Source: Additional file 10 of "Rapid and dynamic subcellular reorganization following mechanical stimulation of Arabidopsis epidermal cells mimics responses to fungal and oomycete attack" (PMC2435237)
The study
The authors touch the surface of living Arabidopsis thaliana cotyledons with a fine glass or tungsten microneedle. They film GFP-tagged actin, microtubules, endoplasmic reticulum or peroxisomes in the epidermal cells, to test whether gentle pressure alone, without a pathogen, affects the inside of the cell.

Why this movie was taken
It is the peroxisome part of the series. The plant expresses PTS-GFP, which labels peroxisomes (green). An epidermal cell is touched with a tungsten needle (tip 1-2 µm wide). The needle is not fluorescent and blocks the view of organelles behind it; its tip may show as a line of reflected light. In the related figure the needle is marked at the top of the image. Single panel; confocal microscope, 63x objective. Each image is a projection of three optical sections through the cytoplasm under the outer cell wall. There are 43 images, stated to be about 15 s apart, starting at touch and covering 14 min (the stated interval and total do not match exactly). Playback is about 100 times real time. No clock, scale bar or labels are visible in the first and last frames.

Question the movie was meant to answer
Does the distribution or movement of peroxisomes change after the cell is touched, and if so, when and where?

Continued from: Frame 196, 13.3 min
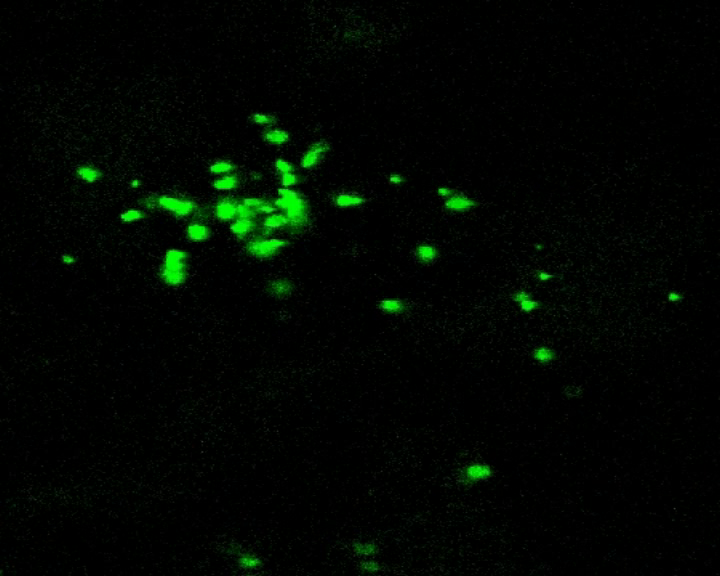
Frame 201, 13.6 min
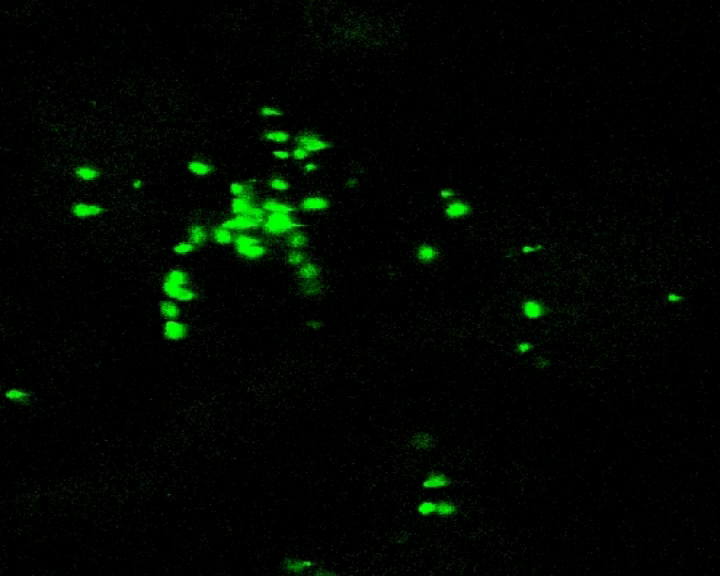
The cell still holds its core of peroxisomes at the contact area, now with files of organelles radiating from it. The core has tightened as the aggregate on its left flank disappeared, perhaps partly into it. Below, the left-flank pair has become a file reaching farther from the core, and a dimmer file descends from the right flank. Actin bundles converging on the site would probably align them this way; the dim file may lie on a strand sloping deeper into the cell. One step cannot show whether either file is delivering or releasing peroxisomes.

The dim peroxisome I called stationary has gone or joined that file, so it was not firmly held. One peroxisome just right of the core has apparently moved inward, while one on the left may have moved out, so exchange runs both ways.

The parked peroxisome on the right remains still, and distant ones were rearranged. Accumulation has therefore persisted, with fluctuations, since about 8.5 to 9.5 min without stopping traffic elsewhere.

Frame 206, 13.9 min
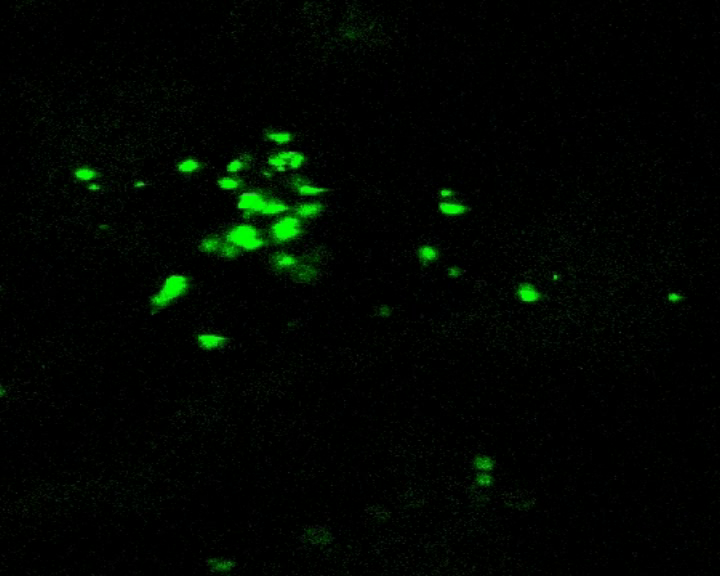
The cell ends the movie with its peroxisomes still concentrated at the contact area, but packed more loosely. In one imaging step the tight core opened into several clumps with gaps between them, and the group above it drew slightly closer, partly as a mottled cluster of small organelles. The files at 13.6 min were short-lived: the left one condensed into an elongated aggregate slanting toward the core, leaving one peroxisome below it, while the dim right one shortened against the core. Actin-myosin pulling against weak tethers would probably do this, though some organelles may have left focus, and net delivery cannot be read from one step.

On the right, the parked peroxisome has not moved, while the lowest group was rearranged again.

Over the whole movie, peroxisomes first gathered convincingly about 8 to 9 min after touch and remained as a fluctuating crowd, while traffic elsewhere continued. Actin's role and the needle as cause remain inferred, since actin is unlabelled and no untouched cell is shown for comparison.

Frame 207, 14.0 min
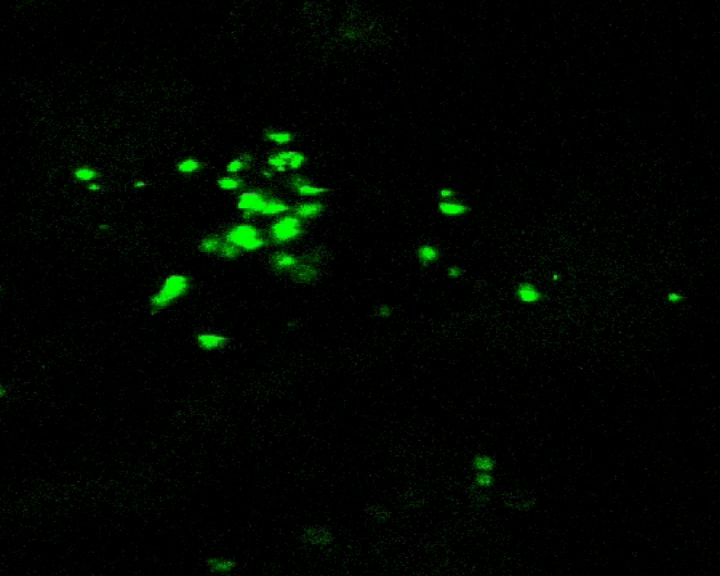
The cell shows no new behaviour here: every peroxisome, including the mobile ones at the contact area and the dim ones at the edge of the imaged depth, has the same position, shape and brightness as at 13.9 min. Living cytoplasm that had been reshuffling at each imaging step would hardly stop everywhere at once, so this is almost certainly the last image repeated rather than a halt in actin-myosin transport.

The end state therefore stands as I described it. The peroxisomes remain concentrated at the contact area in several loose clumps, with a few others dispersed through the rest of the cytoplasm. Whether the looser packing marks the start of release or another fluctuation, like the one reversed after 11.6 min, cannot be told from this movie.

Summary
In a cotyledon epidermal cell, peroxisomes travel through the thin cytoplasm around the vacuole. In other work, actin and myosin inhibitors stop them [PMC1802837]. Their matrix, marked here by PTS-GFP, houses fatty-acid β-oxidation and peroxide-handling enzymes.

At touch, the cell's peroxisomes were scattered. Until about 5 min they moved in fast runs and pauses, passing the probable needle tip without lasting capture. From about 5.8 to 7.5 min a few stayed just below it. By 8.5 min several had formed a compact cluster, and at 9.5 min peroxisomes from the left nearly joined it. PTS-GFP signal around the tip was then about seven times its level over the first 7.5 min, and about twelve times by 10.2 min.

The cluster stayed mobile: it took up a chain at 10.2 min, narrowed amid a loose crowd at 11.6, ringed a dark centre at 12.2, and opened into clumps by 13.9 min. Files of peroxisomes repeatedly met it, probably on converging actin bundles. Intermittent delivery with weak, reversible tethering would explain this, although slowed streaming or locally thickened cytoplasm could contribute. Elsewhere some peroxisomes stayed parked while others kept moving.

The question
Yes: peroxisome distribution changed after touch, in the cytoplasm around and below the probable contact site. The 0.0 min frame shows scattered peroxisomes, 8.5 min the first compact cluster, and 10.9, 12.9 and 14.0 min a larger, changing accumulation. Early hints came at 5.8 to 7.5 min. On the far side of the cell, signal fluctuated without a comparable rise.

Movement changed locally, through retention and inward shifts, while distant traffic continued. Intervals of roughly 15 to 20 s are too long to measure speeds or follow individuals reliably.

The movie answers when and where clearly, but the cause only partly. It shows no untouched cell and no period before touch, and needle position rests on a faint streak no longer distinguishable after about 9 min. The imaged depth probably also changed: the faint diffuse signal just below the site largely faded while the lobes on either side kept theirs. In companion movies of other touched cells, ER signal at the tip doubled within about 7 min and actin cables came to converge near it, which fits a touch response. The 14.0 min frame repeats 13.9.

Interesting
1. Total peroxisome signal in view is three to four times higher late than at touch, and distinct spots roughly double (19 at 0.0 min, 43 at 12.9 min), with large and clumped spots rising most. Visible neighbours supply too little, so the cell may import peroxisomes from deeper or unseen cytoplasm; division or focus drift is possible. I am confident of the increase, unsure of its source. Full-depth imaging with photoconvertible peroxisomes would separate these explanations.

2. Two places to the right of the contact site repeatedly hold a peroxisome. The lower has one almost throughout, shifting at about 7.8 min. The upper was empty or only briefly visited from 2.0 to 7.1 min, was held from 7.5 to 11.9 min, then vacated and refilled by 13.3 min. This suggests lasting docking places, perhaps beside plastids or ER, rather than permanently fixed organelles. I am fairly sure of the occupancy, unsure of the anchor. Faster imaging with plastid and ER markers, plus optical-tweezer pulls, would test this.

3. The accumulation persists while its members rearrange and apparently exchange, and files meeting it swing. Retention may therefore be dynamic, with shifting actin bundles supplying it. I am confident of the rearrangement, less so of exchange or actin's role. Photobleaching the cluster would measure exchange; dual actin imaging and latrunculin or myosin mutants would test the mechanism.

